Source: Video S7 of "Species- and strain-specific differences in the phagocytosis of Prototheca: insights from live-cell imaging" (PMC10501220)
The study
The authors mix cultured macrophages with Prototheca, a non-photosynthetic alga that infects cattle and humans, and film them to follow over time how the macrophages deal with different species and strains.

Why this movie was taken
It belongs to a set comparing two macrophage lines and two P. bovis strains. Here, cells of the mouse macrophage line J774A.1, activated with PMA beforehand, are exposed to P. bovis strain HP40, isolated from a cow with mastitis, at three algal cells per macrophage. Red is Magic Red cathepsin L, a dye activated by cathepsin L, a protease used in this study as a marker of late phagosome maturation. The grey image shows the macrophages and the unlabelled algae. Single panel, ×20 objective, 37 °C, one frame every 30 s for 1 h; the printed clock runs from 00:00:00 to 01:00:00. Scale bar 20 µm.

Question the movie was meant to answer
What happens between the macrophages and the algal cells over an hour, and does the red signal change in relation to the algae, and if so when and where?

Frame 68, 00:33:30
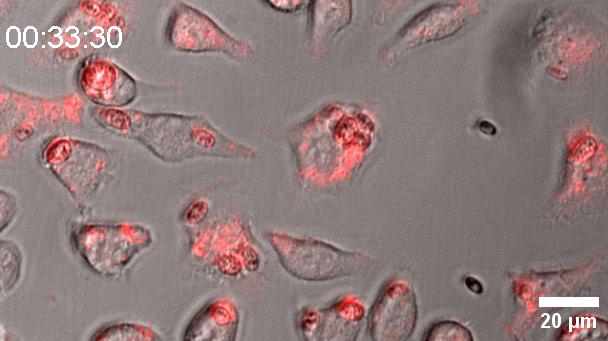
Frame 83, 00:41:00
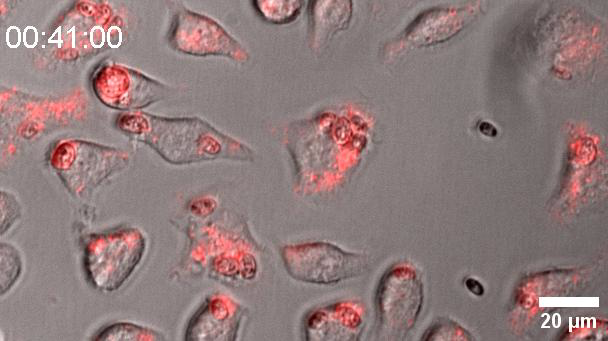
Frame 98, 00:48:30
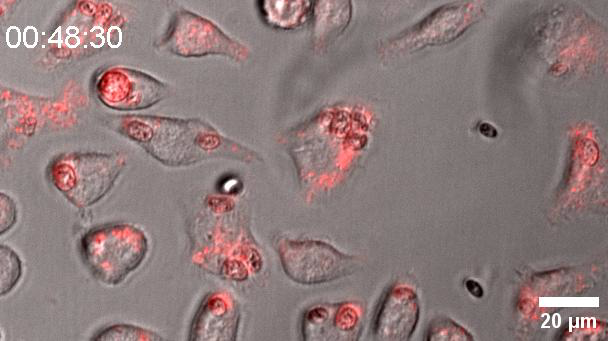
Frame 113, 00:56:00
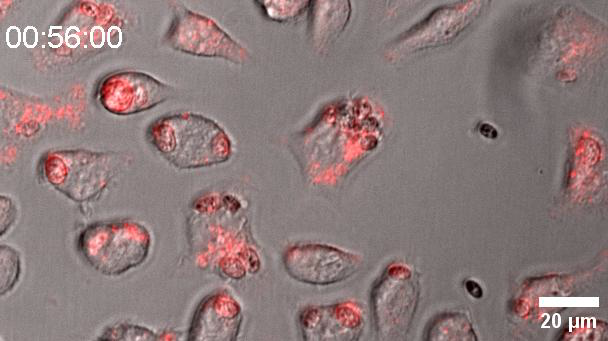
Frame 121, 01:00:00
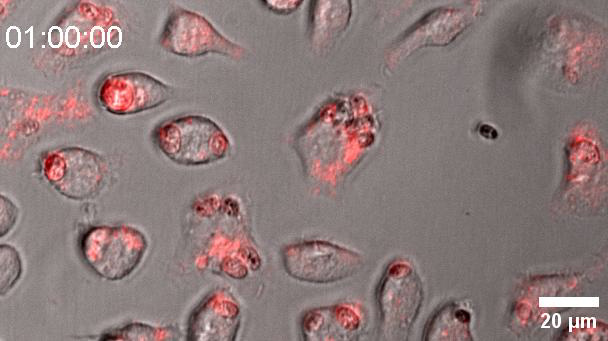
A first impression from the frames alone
A phagosome rich in cathepsin L signal goes dark while its neighbours stay labelled. Frames: after more than 30 min of strong Magic Red, signal over this alga falls by about two-thirds between 00:53:00 and 00:56:00 and stays low. Adjacent algae and the cytoplasmic pool of the same cell remain bright. The loss follows within minutes of a new alga being covered and packed into the same cluster (about 00:52:00), the alga shifts toward the cell edge, and membrane spikes stand above it. Inference: phagosome leakage, re-opening or partial expulsion, or compartment rearrangement under crowding. Late loss of a mature phagosome's content would matter for a pathogen that survives in macrophages. The main alternative is that the new unlabelled alga slid over the old one, so that the two were confused.

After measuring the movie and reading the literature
One swallowed alga suddenly loses its digestive label
In one macrophage, the compartment around the largest of five swallowed algae lost about two-thirds of its digestion-enzyme dye within three minutes while the other algae stayed red, but it happened once and the movie cannot show whether the compartment leaked, opened to the outside or moved out of focus.

The tests that would settle the mechanism (z-stack, damage marker, pH sensor, outside-only algal stain) cannot be run on this single-plane movie. What follows is one event.

The central macrophage takes up a large alga early. Its compartment is red from about frames 20-24 and stays so for some 42 minutes while three smaller algae join it. A fifth lands at frame 100 and is covered by frames 105-107. Red over the large alga then falls from 54 at frame 108 to 39, 25 (frame 113) and 20 at the end; the mean drops to 34%. The other three algae keep 82-107%, and 12 phagosomes elsewhere keep 91-114% over the same windows. So 1 of 16 labelled phagosomes lost its signal. The newcomer can be followed to its right throughout, which speaks against the first reader's main alternative.

Several measurements go against the larger story. The alga moves upward, but so does the cell edge. The spikes become clear only after the loss began. The colour is coded in blocks about as large as the alga. The same cell had covered three algae earlier without any loss from this phagosome (76-107 throughout), and a labelled phagosome in another cell kept its signal when a new alga was caught beside it. Loss thus followed 1 of 5 such captures, so crowding as a trigger is unsupported.

A true loss of dye with the alga retained remains the best reading, at about 50%. Surface opening, leak and loss of acidity would look alike, because the dye is diffusible and held by acidity (established knowledge). The main rival is local: the outline breaks up at frames 110-113, and the alga regains the relief it had when lying on top of the cell. It may have been pushed above focus.

No repeat was found in 4 movies opened; only two were tracked. S8 has one gradual fade, S9 loses its red channel at frame 79, and the abrupt loss in S1 is in a blebbing cell.

The source paper measures when label arrives, not its loss; the HP40 series in Fig. S2 could not be read. The nearest opened work is eructophagy, in which phagolysosomes release soluble content and keep their particle. Cryptococcus phagosomes also lose dextran abruptly. What remains new is one unexplained example with this alga in this cell line.

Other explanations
1. Local height shift or stacking (A pushed above focus, or unlabelled material over it): about 33%. For: outline breaks up at frames 110-113, contrast changes, relief resembles frames 8-16 when A lay on the cell. Against: A stays visible, reaches the level of an unlabelled alga, and B-D stay mostly red.
2. Change of the alga itself, such as sporangium opening: about 7%. For: fragmented outline at 110-113. Against: an oval of similar size is visible at 115-121.
3. Compression as the whole cause: about 6%. For: block-shaped border. Against: dark state lasts 8-10 frames while adjacent blocks update.
4. Newcomer confused with A: about 4%; tracking speaks against it.
5. Content passing to N: a sub-route within the 50%. For: N brightens as A dims. Against: N lies by the bright pool and should gain its own label; cell total falls.
6. Bleaching or a global step: excluded by 12 of 12 other phagosomes.

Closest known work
PMC9163141 (opened, passages), nearest: eructophagy. Mature phagolysosomes fuse briefly with the surface and release soluble content while keeping the particle. Same: sudden content loss, cargo kept. Differs: primary macrophages, with the authors noting that the transient neutralisation was not seen in immortalised lines; other cargo; usually brief, whereas no recovery is seen here in about 4-6 min.
PMC2920849 (opened, passages): Cryptococcus phagosomes lose dextran abruptly on permeabilisation or at expulsion. Differs: a fungus, dextran and actin probes; here no complete expulsion is seen.
PMC3430864 (not opened, abstract): non-lytic expulsion of Candida; here the alga does not leave.
PMC10581180 (not opened, abstract): phagosome integrity loss with Candida hyphae; here no filaments.
Left as new: one example, of unknown mechanism, of late selective label loss with P. bovis in J774A.1. One search named Prototheca and returned only the source paper on it.

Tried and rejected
Newcomer confusion: against tracking. Global bleaching, focus or display step: rejected. Approach to the cell edge: not supported, the edge moved too. Spike strip measure: unsafe for the same reason. Key-frame refresh at frame 109 as the cause: no background chroma refresh there. Capture as a trigger: 1 of 5. S10 fall: tracking failure. S8 gradual fade: different time course. S1: blebbing cell, used only to show that the measure finds a true loss. Automatic-track worst ratio of 0.63 (p4, frame 92) coincides with the global step and is not a loss.

